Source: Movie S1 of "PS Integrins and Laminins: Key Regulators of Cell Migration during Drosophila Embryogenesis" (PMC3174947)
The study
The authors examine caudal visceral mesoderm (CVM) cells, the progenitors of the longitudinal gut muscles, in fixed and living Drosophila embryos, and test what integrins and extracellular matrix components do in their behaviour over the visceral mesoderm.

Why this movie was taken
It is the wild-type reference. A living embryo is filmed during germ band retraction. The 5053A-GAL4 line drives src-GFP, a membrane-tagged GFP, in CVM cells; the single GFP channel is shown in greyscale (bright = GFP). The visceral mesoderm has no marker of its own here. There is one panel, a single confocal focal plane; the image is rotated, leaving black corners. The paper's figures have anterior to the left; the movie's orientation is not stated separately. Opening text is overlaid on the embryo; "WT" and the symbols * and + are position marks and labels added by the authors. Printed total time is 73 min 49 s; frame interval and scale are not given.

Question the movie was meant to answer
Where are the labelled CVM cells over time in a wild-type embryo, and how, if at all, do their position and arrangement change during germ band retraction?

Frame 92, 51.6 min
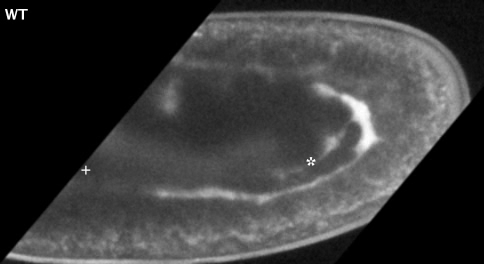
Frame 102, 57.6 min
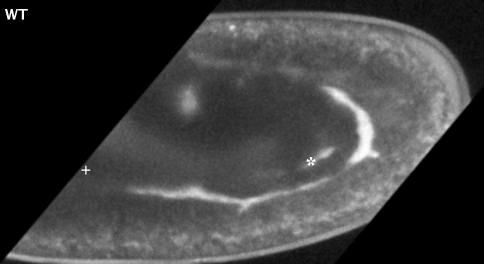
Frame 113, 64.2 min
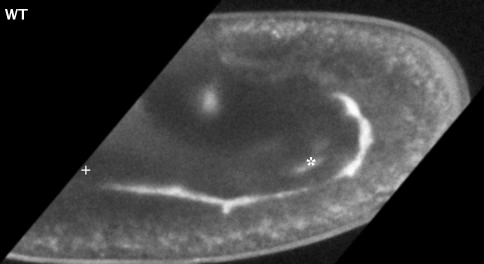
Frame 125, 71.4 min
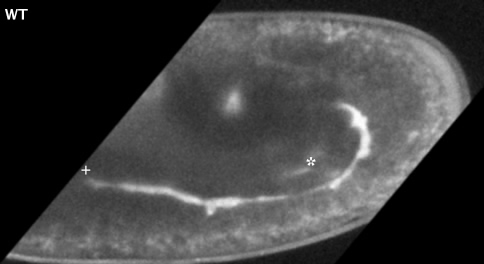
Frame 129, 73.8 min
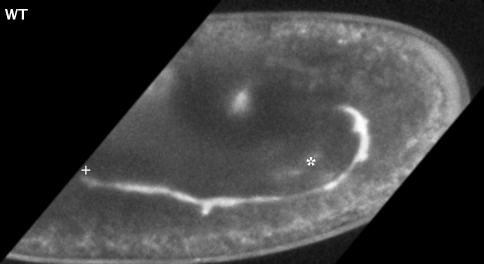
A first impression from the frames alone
A persistent ventral spur sits at the point of a V in the file, as a tether under tension would. Seen: a small dot on the file at about 48 min becomes a ventral spur by 50.4 min, lengthens, persists to the end and stays at an angular kink. The file slopes dorsally away from it on both sides. Earlier notes report that it travels at the pace of the tissue it points into. Inference: a free lateral protrusion need not bend the file, whereas an attachment pulling ventrally would hold it in a V. The spur could be the point where tissue flow is transmitted to the file, with the front crawling ahead of it. It could also be a branching cell, or a fold in the visceral mesoderm that the file merely follows.

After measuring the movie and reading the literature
Gut-muscle cell spur is ordinary; bend came first
In one filmed fly embryo a small downward spur does form where a file of migrating gut-muscle precursors bends, but the bend was already there at nearly the same angle before the spur could be seen, so the spur looks like an ordinary cell protrusion and need not be a tether that pulls the file into a V.

What cannot be tested comes first. This movie has no substrate marker, no adhesion marker, no ablation and one focal plane. The cause of the bend and any pull on it stay untested, and everything below concerns one spur in one embryo.

Caudal visceral mesoderm (CVM) cells crawl over the visceral mesoderm while the germ band retracts. The first reader saw a ventral spur at a V in the file and suggested a tether under tension.

The spur is real. It emerges at frames 86-90, is clear from frame 98 and lasts to the end, its signal rising from 18 to 113 grey levels above background.

The tether reading has the wrong order. The file was bent to 155-160 degrees in 10 of 10 sampled frames from 68 to 86, before or at the spur's first trace, and to 154-157 degrees in 8 of 8 from 88 to 114. Against this, the bend is 2 degrees sharper on average afterwards, and 6 degrees sharper between frames 84-86 and 102. A small effect of the spur, or an earlier attachment out of focus, is not excluded.

Over frames 100-129 the spur moves 46 px and the tissue beneath it 47, while sub-intervals differ by up to 4 px either way. This is not special to the spur: a shoulder without one also moves near tissue speed. But before the spur the bend moved more slowly than nearby tissue and stalled in frames 76-82, so I cannot say that tissue carried it throughout.

The spur looks like a protrusion. A notch separates it from the cell in front and it joins the thicker cell behind; that it belongs to a follower cell is inference. A hair at its tip extends, bends forward and is gone by frame 125 without the file relaxing, though the base stays. One other spur, at the posterior bend, is transient. The long life of this base is unlike a simple filopodium.

The paper largely covers the spur. In the one other usable movie, S2, the authors' arrowhead marks a ventral spur at the front of a follower cell, on a file that looks nearly straight. They call such structures protrusions and propose that integrins adhere them. Fig 1C, one fixed younger embryo, shows visceral mesoderm already wavy with a ventral vertex before CVM cells arrive, which supports a substrate origin of the bend without proving it here.

What is left as new is small: one long-lasting spur moving at about tissue pace. Labelled visceral mesoderm and talin would decide whether it is a hold-fast.

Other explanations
1) Tether under tension makes the V. For: spur at the vertex, nearly keeps pace with tissue, front runs ahead, 2-6 deg sharpening at emergence. Against: nearly the same bend in 10 of 10 earlier sampled frames; no relaxation as the hair withdraws, though the broad base remained, so this is weak. About 8%.
2) Anchorage that does not make the bend. Spur and tissue nearly co-move, but a slow follower cell on moving tissue would too; a spur-free dorsal shoulder also moves about -1.1 px/frame against tissue -1.0 to -1.25. Not excluded, about 20%, compatible with the best explanation.
3) Cell part filling a cleft in the wavy substrate. It sits at the trough; no marker. About 15%, also compatible.
4) Rounding, dividing or second cell below the file. The follower swells late; no separation seen. About 5%.
5) Focus, compression or splice artefact. Against: continuous growth and translation at one site, no frame jump in the interval. Under 3% for existence; focus drift may change apparent brightness and length.

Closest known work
NEAREST, opened: PMC3174947 (source). Same cells and marker; reports protrusions and arrowheads an equivalent ventral spur in Movie S2; proposes integrin adhesion of protrusions. Left as new: only the description of one long-lasting spur in Movie S1, its pace relative to tissue and the earlier bend.
PMC10508689 (opened, passages): longitudinal muscle precursors with long dynamic filopodia contacting substrate and neighbours; later stage (14 onward), dorsoventral migration.
PMC11165717 (opened, passages): CVM cells migrate on trunk visceral mesoderm, with more stable contacts to each other and the substrate in the second phase; no spur or tether in passages read.
PMC6679368 and PMC3265058: tried, not in the open collection, not read.
PMC13661273: search abstract only; tissue flow guides Xenopus myeloid cells, loose analogy.

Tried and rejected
Early ridge traces jumped to epidermal texture or stuck at the search border (a check crashed). A check misplaces the vertex before frame 88 (its 166 deg mean for frames 68-86, which taken at face value would mean an 8 deg sharpening, is discarded for that reason), so pre-spur angles come from a check. Frames 64-66 in a check are flatter (165, 161 deg), so the bend itself develops by frame 68. Angle against spur signal from frame 88 (rho 0.66, flatter as the spur grows) is confounded by time and not used. Movie S2 angles are noisy (169-188 deg in frames 51-59) and contaminated by the arrowhead from 61; no clean angle exists while its spur is visible, so 'nearly straight' is by eye. Movie S3 is not a negative control. Tissue windows crossing the static embryo border gave zero motion.

